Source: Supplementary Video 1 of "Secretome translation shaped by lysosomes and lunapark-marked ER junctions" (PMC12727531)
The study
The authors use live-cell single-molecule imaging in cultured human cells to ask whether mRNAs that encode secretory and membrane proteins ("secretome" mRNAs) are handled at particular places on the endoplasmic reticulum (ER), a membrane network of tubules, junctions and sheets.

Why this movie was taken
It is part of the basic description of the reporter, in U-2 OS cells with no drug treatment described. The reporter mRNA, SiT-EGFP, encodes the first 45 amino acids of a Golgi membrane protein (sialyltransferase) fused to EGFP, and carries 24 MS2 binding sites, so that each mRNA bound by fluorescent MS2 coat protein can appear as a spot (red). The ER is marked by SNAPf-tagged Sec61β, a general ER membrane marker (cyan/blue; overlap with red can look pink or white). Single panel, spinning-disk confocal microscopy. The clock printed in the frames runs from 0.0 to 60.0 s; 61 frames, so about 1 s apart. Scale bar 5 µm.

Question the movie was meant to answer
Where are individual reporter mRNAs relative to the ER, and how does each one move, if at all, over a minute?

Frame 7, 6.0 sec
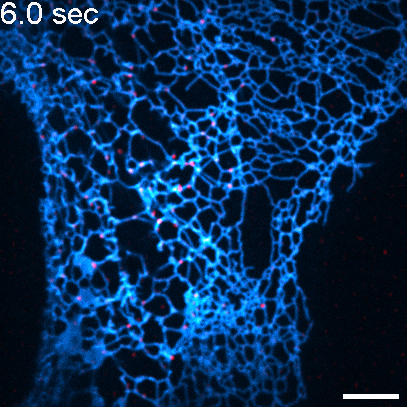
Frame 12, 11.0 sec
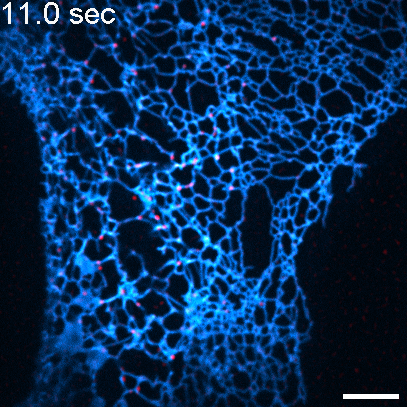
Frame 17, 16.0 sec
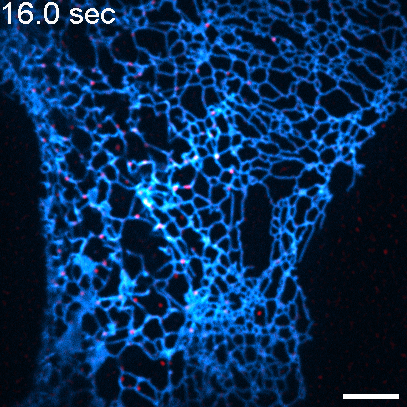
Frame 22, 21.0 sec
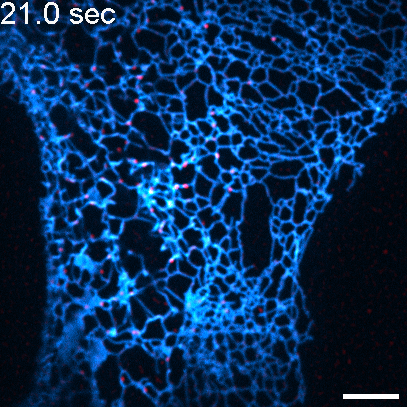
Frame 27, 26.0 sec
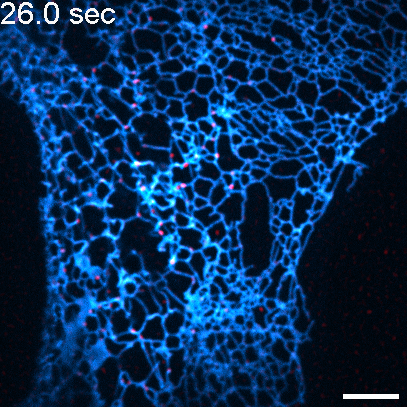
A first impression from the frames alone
A signal stays parked off visible ER for about 28 s while the tubules around it are rebuilt. Seen: a soft MS2 signal returns to nearly the same spot (within about 0.5 µm) from 6 to 34 s, dimming at times, while bordering tubules shift and reconnect. Established: a freely diffusing mRNA should leave the focal plane within a frame or two, and an ER-tethered one should follow its membrane. Inference: something other than the visible ER holds it, such as a late endosome or lysosome, a mitochondrion, the cytoskeleton, or ER just out of plane. If it is a real message, it would be a second class of slow secretome mRNA that a simple 'slow means ER-tethered' rule would misclassify. A coat-protein or dye deposit remains possible.

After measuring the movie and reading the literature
An mRNA spot parked between visible ER tubules
One labelled-mRNA spot stayed for 29 frames (28 seconds) in a gap of the ER network while nearby tubules rearranged, but it carries a faint signal of its own in the ER colour, so it may well sit on a hidden scrap of ER or be a two-colour particle.

What cannot be tested comes first: no movie offers a z-stack, an organelle marker with the ER and this reporter, or cells without the reporter. What holds the spot is therefore unknown.

What is seen: one red spot (1 of 1 examined, one cell) sits in an ER gap in 29 of 29 frames, 7-35, wandering about 0.15 um while tubules around it slide and reconnect. Randomly displaced detections never made an off-ER track longer than 4 frames. Its motion levels off, and its 1-s MSD of 0.042 um2 is below the paper's 0.055 cutoff, though about four times the paper's population average of 0.011. The observation stands.

The inference that something other than ER holds it is weaker. The spot carries a faint focus in the Sec61beta channel: at least 10 grey levels in 15 of 23 well-separated frames, against 12 of 66 matched red spots and 76 of 1,830 empty positions. It follows the red spot and is missing just after it leaves. But it is weak, falls below 10 in 8 of those 23 frames, and some other spots show it too. A sliver of ER out of plane, a detached ER vesicle, or a lysosome bright in both colours could each give this. ER vesicles bearing Sec61beta and ribosomes are known in secretory cells and neurons.

A search of the movie found one better candidate for the reader's idea. Spot Q stays near one place for most of frames 1-43 with no ER focus (0 of 14 matched frames at or above 10), but touches ER midway and its MSD is at the cutoff. A third spot lies so near the ER edge that ordinary tethering suffices.

In Video 2, 6 of 391 long slow tracks are mostly away from segmented ER; in the puromycin movie 2 of 14 are. The higher share under puromycin (Fisher p = 0.03, one cell each, tiny counts, rough segmentation) speaks against translation as the cause and for inert particles or passive trapping. One apparent Video 2 case was on a dim tubule tip.

The paper says slower puncta were always ER-bound. In single focal planes a few dots do not look so, but that does not show that they are free of ER, and I have no measure of their effect on its fractions. I score this as a real but modest exception, most likely hidden or detached ER membrane or a two-colour particle.

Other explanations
(1) Two-colour non-RNA particle (lysosome or endosome with dye, degraded tag, or autofluorescence), about 28%. For: signal in both channels, compact; a slow off-ER dot also occurs under puromycin, where translation cannot hold it. Against: red amplitude (about 130) is in the range of other single spots. No reporter-free control.
(2) Reporter mRNA on a lysosome, mitochondrion or cytoskeleton, about 22%. For: confined with no ER link visible; spot Q has no ER focus (0 of 14 matched frames >=10). Against for P: needs a separate cause for its ER-channel focus.
(3) Several mRNAs visiting by chance, about 4%. Against: null above; but identity at frame 11 is uncertain.
(4) Camera, compression or duplicate-frame artefact, about 1%. Against: PSF-sized, moving, no duplicates. A 0.7-0.8 px red-ER offset exists, too small to explain 0.18-0.71 um.

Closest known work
PMC12727531 (opened): same movie and motion rule; no comment on slow off-ER spots found.
PMC7112762 (opened at passages): Sec61beta-positive ribosome-associated vesicles, separate from the ER network in secretory cells and neurons, some stalling; authors suggest local translation. Same: small ER-marker focus off the network. Differs: cell types; no single tracked reporter mRNA in the passages read. Left as new: a single MS2 spot with such a focus in U-2 OS, n = 1, membrane identity untested.
PMC6890474 (abstract opening only): RNA granules riding lysosomes. PMC4764586 (abstract opening only): beta-actin mRNA motion and ribosomes. PMC3280339 (abstract opening only): dye-labelled HaloTag protein in lysosomes.

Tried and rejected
Plain bleed-through: unlikely. Chance revisits: spatial null. Focus jump at frame 36: ER stays sharp. Spot at x142, y145 in frame 36 as P released: unproven, dB 1. Second-pass MSD for P (0.099) dropped because the tracker jumped to neighbours in frames 31-33. Track T dropped: mixes an on-ER spot with gap visits. Spot S (frames 21-46, MSD 0.047) demoted: median only 0.25 um from ER, starts and ends on ER, so close tethering explains it. Q (frames 1-43) touches ER at 28-29 and its identity there is not secure. Video 2 dot near x128, y282: on a tubule tip.

